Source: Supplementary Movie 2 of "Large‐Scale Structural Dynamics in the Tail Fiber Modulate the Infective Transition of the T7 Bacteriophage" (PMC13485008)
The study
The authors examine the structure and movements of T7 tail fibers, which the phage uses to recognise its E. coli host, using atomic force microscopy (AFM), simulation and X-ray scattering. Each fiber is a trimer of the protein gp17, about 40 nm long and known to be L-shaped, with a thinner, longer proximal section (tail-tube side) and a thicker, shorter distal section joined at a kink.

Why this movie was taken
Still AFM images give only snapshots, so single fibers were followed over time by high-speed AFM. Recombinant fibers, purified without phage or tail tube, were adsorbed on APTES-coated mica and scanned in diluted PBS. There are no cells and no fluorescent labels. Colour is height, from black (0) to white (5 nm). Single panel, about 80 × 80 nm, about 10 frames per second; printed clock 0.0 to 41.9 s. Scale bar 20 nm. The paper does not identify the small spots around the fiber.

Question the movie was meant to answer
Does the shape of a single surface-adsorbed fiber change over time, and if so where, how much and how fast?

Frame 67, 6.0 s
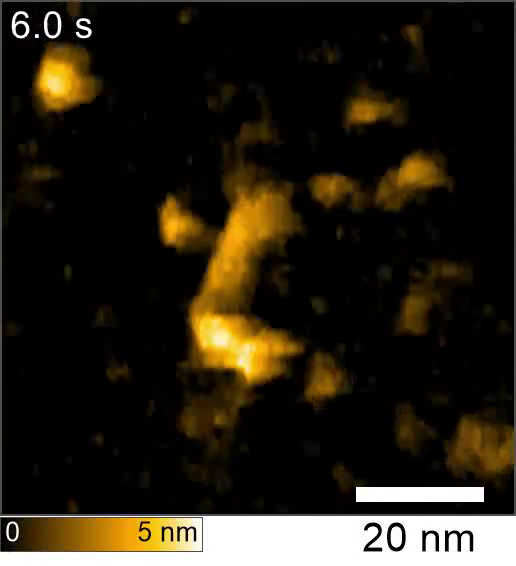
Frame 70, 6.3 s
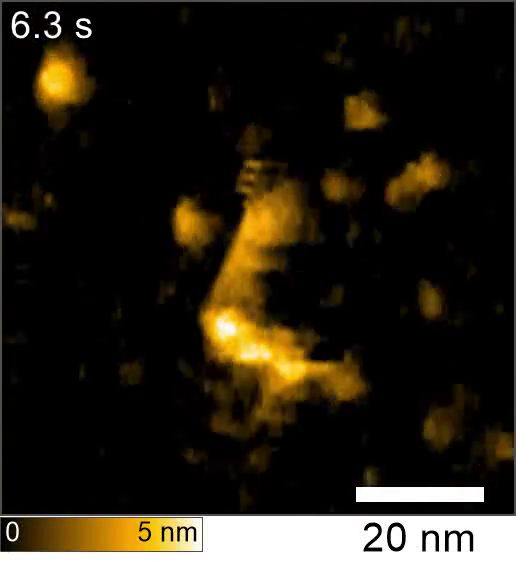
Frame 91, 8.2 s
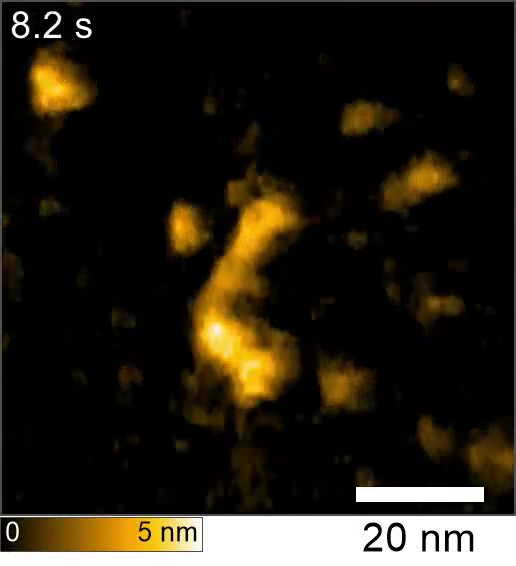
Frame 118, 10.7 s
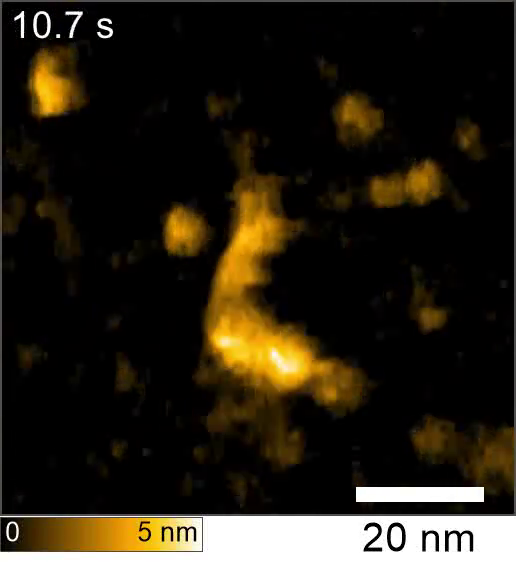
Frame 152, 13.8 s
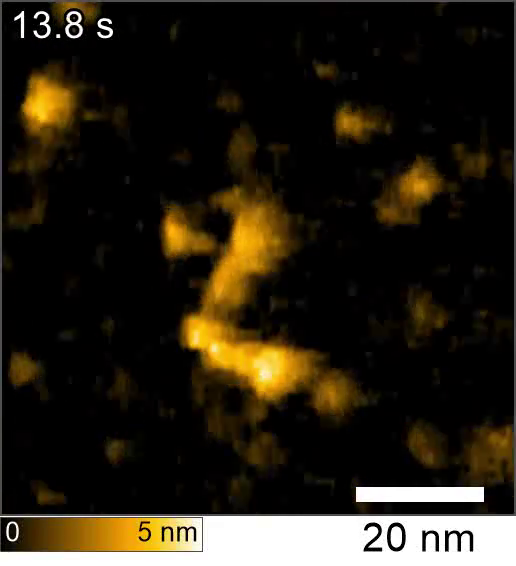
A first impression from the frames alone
Mid-scan breaks of the distal section repeat a similar outward geometry, hinting at a short-lived open state. Seen: at 5.9, 8.4 and 11.9 s the section is cut into slabs, some pointing toward its usual tip position and others displaced to the outer side of the L, close to the extension of the arm. At 41.6 s a well-resolved scan shows a similar open direction (about 130°). The section is whole again by the next scan or soon after. Inference: the similar outward direction suggests a defined, rarely occupied open state reached and left within one scan, rather than random jitter. Abrupt slab edges imply transitions over only a few scan lines, so the hinge may switch much faster than the angles from whole frames suggest. Repeated pushing by the tip along its scan direction could give the same pattern.

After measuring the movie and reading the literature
Phage fiber arm swings open mid-scan
In 14 of 307 scans of one T7 tail fiber the outer arm appears sliced and shifted outward because it moved while being scanned; this fits fast motion about the known hinge, but a distinct open state is not shown and pushing by the scanning tip could not be tested.

Whether the tip pushes the arm cannot be tested here: no force series, retrace data or rotated scan exists. The cause of the movement is therefore open.

T7's tail fiber is an L with a hinge. The first reader saw the distal arm sliced, with pieces displaced outward, and proposed a brief, defined open state. The slices are real. All three named scans are cut along scan lines, though only f92 and f131 have pieces beyond the kink; f65 does not. A third of the video frames are repeats, leaving 307 distinct scans about 0.137 s apart. Outward slices occur in 14 of them. In a matched test the distal arm jumped left in 16 and right in 7 of 285 scans, while the proximal arm and a nearby spot never did. So the arm moved during scanning; the scanner did not.

The evidence for one open state is thin. Displacement also goes inward (39 flagged scans), and slice directions range over 51-108 degrees. A two-component fit is preferred after 6 s, but it rests on seven scans; three lose their high angle when the kink is placed differently, and others are cut images that mix positions. The paper's own trace for this fiber shows two extremes and a graded tail. The opening at 41.6 s fills two successive scans, so it was not left within one.

A fixed spot sits beside the arm's end. After 6 s, 9 of 13 sliced scans show an empty gap there, against 23 of 250 others. That looks like release, but a displaced arm empties the gap anyway, and during 2.9-6 s, with the gap empty in 22 of 23 scans, only one passed the slice test and the bend was no wider. Pinning is conjecture.

Movie S3 shows six similar slices and one straightening by eye, although my automatic test there failed to confirm them (1 of 51). Movie S4 is undecided: no opening in the 33 scans I viewed, but its edge test was not clean.

The paper already reports rapid opening and return. Movement within a scan and tip disturbance are known for this microscope. What is left is modest: a count of arm-specific slices in one fiber, 1.2-3.6 nm high, which by inference last milliseconds and warn that whole-frame angles can mix positions. Line scanning with force and axis controls would decide.

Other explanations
1. Defined, rarely occupied open state (about 10%). For: after 6 s a two-Gaussian fit beats one (BIC 1850 v 1942; 3% at ~151 deg). Against: seven scans only (f76, 92, 245, 356, 370, 457, 458); with the other kink placement f76, f245 and f370 fall to about 110 deg or less and four scans, three events, remain; f92, f356 and f370 are cut, so their angle mixes positions; slab directions spread over 51-108 deg; the paper's trace has a graded series of peaks at 113-130 deg and only two extremes.
2. Tip pushing as main driver (about 35%, not excluded). For: scan-line-shaped slabs, displacement both ways, published tip effects and larger retrace torque. Against: only the distal arm is affected. Horizontal offset cannot discriminate, since a raster can show no other.
3. Scanner or feedback glitch (under 5%): reference structures intact.
4. Repeated frames or re-centring (under 3%): repeats copy whole scans; image-position steps occur near 6.0 and 27.6 s only.
5. Debris under the arm (about 5%): faint smear below the arm in many scans, but slabs are as bright as the arm.

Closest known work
Nearest: PMC13485008 (source, opened): same movie and rapid open-and-return; it lacks the sub-scan reading. PMC7592071 (opened in passages): molecules often move during one HS-AFM scan and the image can miss, duplicate, shrink or stretch parts; this is the same imaging effect on other proteins. PMC7496922 (opened in passages): the scanning tip disrupts even streptavidin-biotin binding; different sample. PMC10077026 (opened in passages): asynchronicity is inherent and retrace scanning is more invasive; a review. PMC7538599 (abstract only): line scanning with millisecond resolution on a transporter; the method that would test this. What is left as new: the count and arm-specificity of slabs in this T7 fiber movie.

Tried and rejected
Row-to-row jump detector: dominated by smoothing and the kink itself; distal left jumps of at least 3 nm in only 1.6% of scans. Absolute bend: first measurement misplaces the kink at 2.9-6 s, second before 2.8 s, and they disagree by ~20-35 deg; only within-epoch contrasts after 6 s are used, plus the docked/undocked comparison at 2.9-6 s. Roughness as cause of late events: no difference between event and other scans, although proximal right-edge roughness rose from 0.31 to 0.37 nm late in the movie. Pinning and release: not dropped, but several counts oppose it (see best explanation). S4 as a negative control: dropped, since its edge test was not clean.

